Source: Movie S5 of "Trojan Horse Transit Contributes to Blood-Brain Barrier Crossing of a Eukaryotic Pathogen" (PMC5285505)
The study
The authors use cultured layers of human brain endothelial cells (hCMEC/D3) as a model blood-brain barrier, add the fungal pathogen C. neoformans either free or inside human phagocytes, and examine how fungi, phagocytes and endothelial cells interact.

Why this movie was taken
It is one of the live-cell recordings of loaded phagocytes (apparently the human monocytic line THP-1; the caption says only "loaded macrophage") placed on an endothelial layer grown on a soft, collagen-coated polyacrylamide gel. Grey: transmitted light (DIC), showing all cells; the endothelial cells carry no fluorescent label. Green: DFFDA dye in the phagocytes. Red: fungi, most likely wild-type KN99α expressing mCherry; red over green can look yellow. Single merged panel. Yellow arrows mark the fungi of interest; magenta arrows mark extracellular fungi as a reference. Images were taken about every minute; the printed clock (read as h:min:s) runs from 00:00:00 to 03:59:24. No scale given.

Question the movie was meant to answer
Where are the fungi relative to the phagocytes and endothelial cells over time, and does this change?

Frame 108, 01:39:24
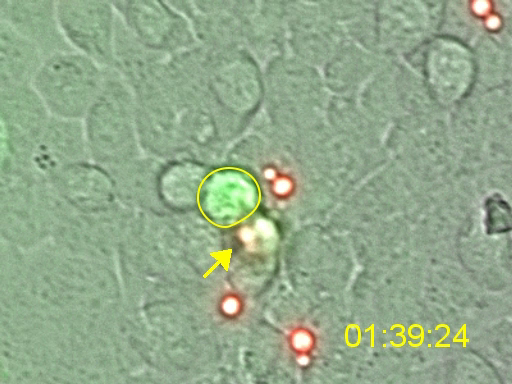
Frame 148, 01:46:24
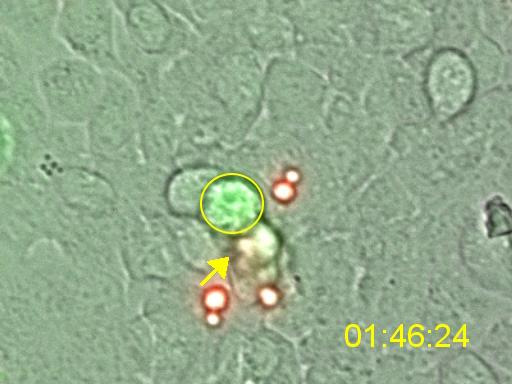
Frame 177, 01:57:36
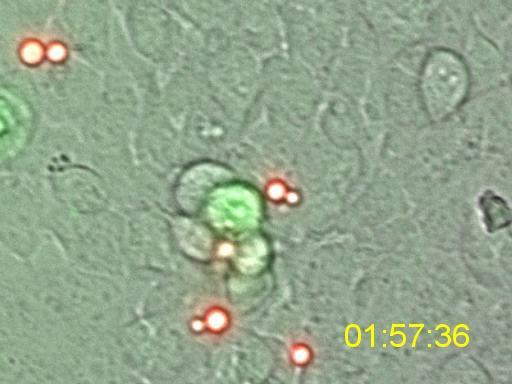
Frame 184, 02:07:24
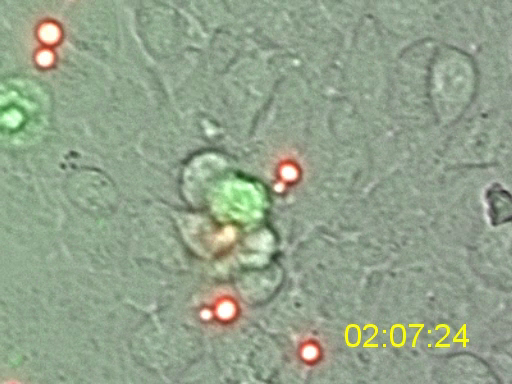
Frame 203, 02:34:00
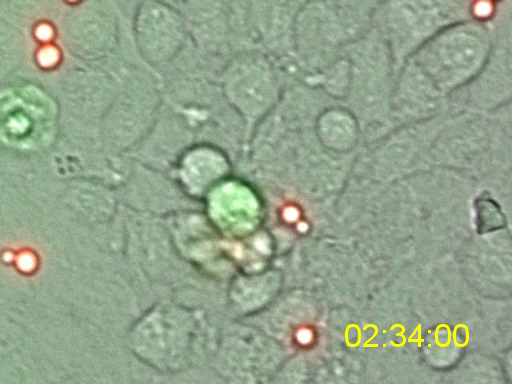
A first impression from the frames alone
Fungus leaves an intact-looking phagocyte and stays confined beside it while free yeasts wander. mCherry cargo is at the lower margin at 01:32:24, straddles it at 01:35:12 and lies outside the round body by 01:36:36. It then stays within about one phagocyte width of the exit site to 03:59:24, while free pairs in the same field slip many diameters. The host keeps a sharp outline and its DFFDA shows no step at release. Non-lytic exit is known. Confinement that outlasts withdrawal of any visible host lobe is what would distinguish transfer to an endothelial cell from simple expulsion. Destination is inferred, because depth and endothelial membrane are not shown.

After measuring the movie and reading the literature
Fungus leaves its carrier cell but stays beside
In one recorded event a yeast slips out of the rounded body of an intact immune cell and stays against it for over two hours, but the immune cell's dye appears faintly at the exit side beforehand, so the movie cannot show that an endothelial cell has received the yeast.

The test that would settle this, a depth stack or an outside-only stain, does not exist for the recording. What follows is one exit from one phagocyte.

A loaded phagocyte rests on an endothelial layer among several unlabelled round cells. Its yeast moves to the lower margin, straddles it at 01:35:12 and lies outside the round body at 01:36:36. The phagocyte keeps its outline and its dye fades gradually. The yeast stays beside it to the end. Frames 76-171 are about a dozen held, annotated images, so the exit itself rests on about three.

Is the stay unusual? Over windows of 40 images the cargo strays 14 pixels at most on median, against 21-28 for free yeasts, and 0 of 4 are as still. Over 20 images, 2 of 7 are as still. So the first reader's contrast holds on the hour scale, allowing that I sampled the cargo sparsely and that broken tracks lose the fastest yeasts. Stillness does not name the holder, however: in Movie S4 yeasts also remain beside phagocytes after non-lytic exit.

The receiving body is not free of phagocyte dye. Green on that side rises from 0.10 to 0.27 of the host level before the yeast leaves, while an equally round neighbour stays below 0.10; the rise survived each sector setting I could read. Free-yeast halos add no green, so it is not red bleed-through. At about 01:56-02:06 the yeast hops left and returns, and the right body's green falls. Against a lobe: green does not return with the yeast, and later left-side green is little above the control. A thin lobe, passed cytoplasm or stray host light all remain possible.

The cargo's dim, ringless look after exit suggests a different depth or cover from free yeasts, which favours a cell holding it. I put endothelial transfer at just under half, a retained lobe at a quarter and wedged expulsion at a fifth.

The source paper already reports this: Movie S5 is captioned as macrophage-to-endothelium transmission, with two instances and 3% of events, drawn in Fig. 6B. Macrophage-to-macrophage transfer dates from 2007, and later work treats it as exit plus uptake. What remains is a caution: exit-side dye should be explained before this movie is taken as proof of transfer.

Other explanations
1) Still in a thin or partly transmigrated phagocyte lobe, about 25%. For: directional green at the exit side before exit, absent from the upper-left round body; the right body loses green when the cargo leaves, though still round and bright; S7 shows cargo pinned in part of a phagocyte. Against: after frame 187 green at the left (0.28 falling to 0.18 of host) is hardly above the upper-left control (0.14 to 0.20), green does not follow the cargo back to the right (0.02-0.07), and by 231-264 the cargo side has almost none.
2) Non-lytic expulsion, yeast wedged between, beneath or on the cluster, about 20%. For: S4 right. Against: the exited cargo does not look like a free yeast.
3) Host rolled off a yeast that lay below it from the start, about 5-10%. For: blurred red haze outside the host outline in frames 62-75. Against: sorting excluded phagocytes with external fungi.
Separately, the exit-side green may be refracted or out-of-focus host light. The neighbour control argues against simple spill but is one cell of unknown height; not excluded.

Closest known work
Nearest: PMC5285505 (source, opened): same event and same claim. What is left as new is only the measurement: hour-scale confinement and early exit-side dye, in one event. PMC1976318 (passages opened): lateral transfer between macrophages, 4 events in 177 human macrophages, within ten minutes; recipient is a macrophage. PMC1988836 (passages opened): macrophage-to-macrophage spread with cell fusion, actin dependent. PMC9302974 (opened; abstract passages): transfer as sequential exit and phagocytosis. PMC7692806 (passages opened): review noting that dispute. PMC5730104 (passages opened): same group's review with the 'taxi' idea. PMC10100726 (passages opened): zebrafish microglia transfer or take up yeast at the barrier. PMC4786427 (search abstract only): bacteria passing with cytosol by trogocytosis, a lead for dye moving with cargo.

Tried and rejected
Automatic cargo tracking on smoothed R-B was misled by free-yeast halos and saturation; replaced by by-eye positions. Host segmentation in frames 76-171 includes the yellow outline and locked on the arrow at frame 76; a check replaced that centre but a check did not, so its 84-164 ratios are less reliable (upper-left control reaches 0.18-0.32 at a +15 degree shift, against my reading). My first view that confinement is not distinctive was rejected for windows of 40 images or more. Red bleed-through as the source of green was rejected. A green shift to the left with the cargo was downgraded: the upper-left control rises too. Wider linking distance (50 px) joins different yeasts in places (radii up to 203 px), so I rely on the 25 px result.

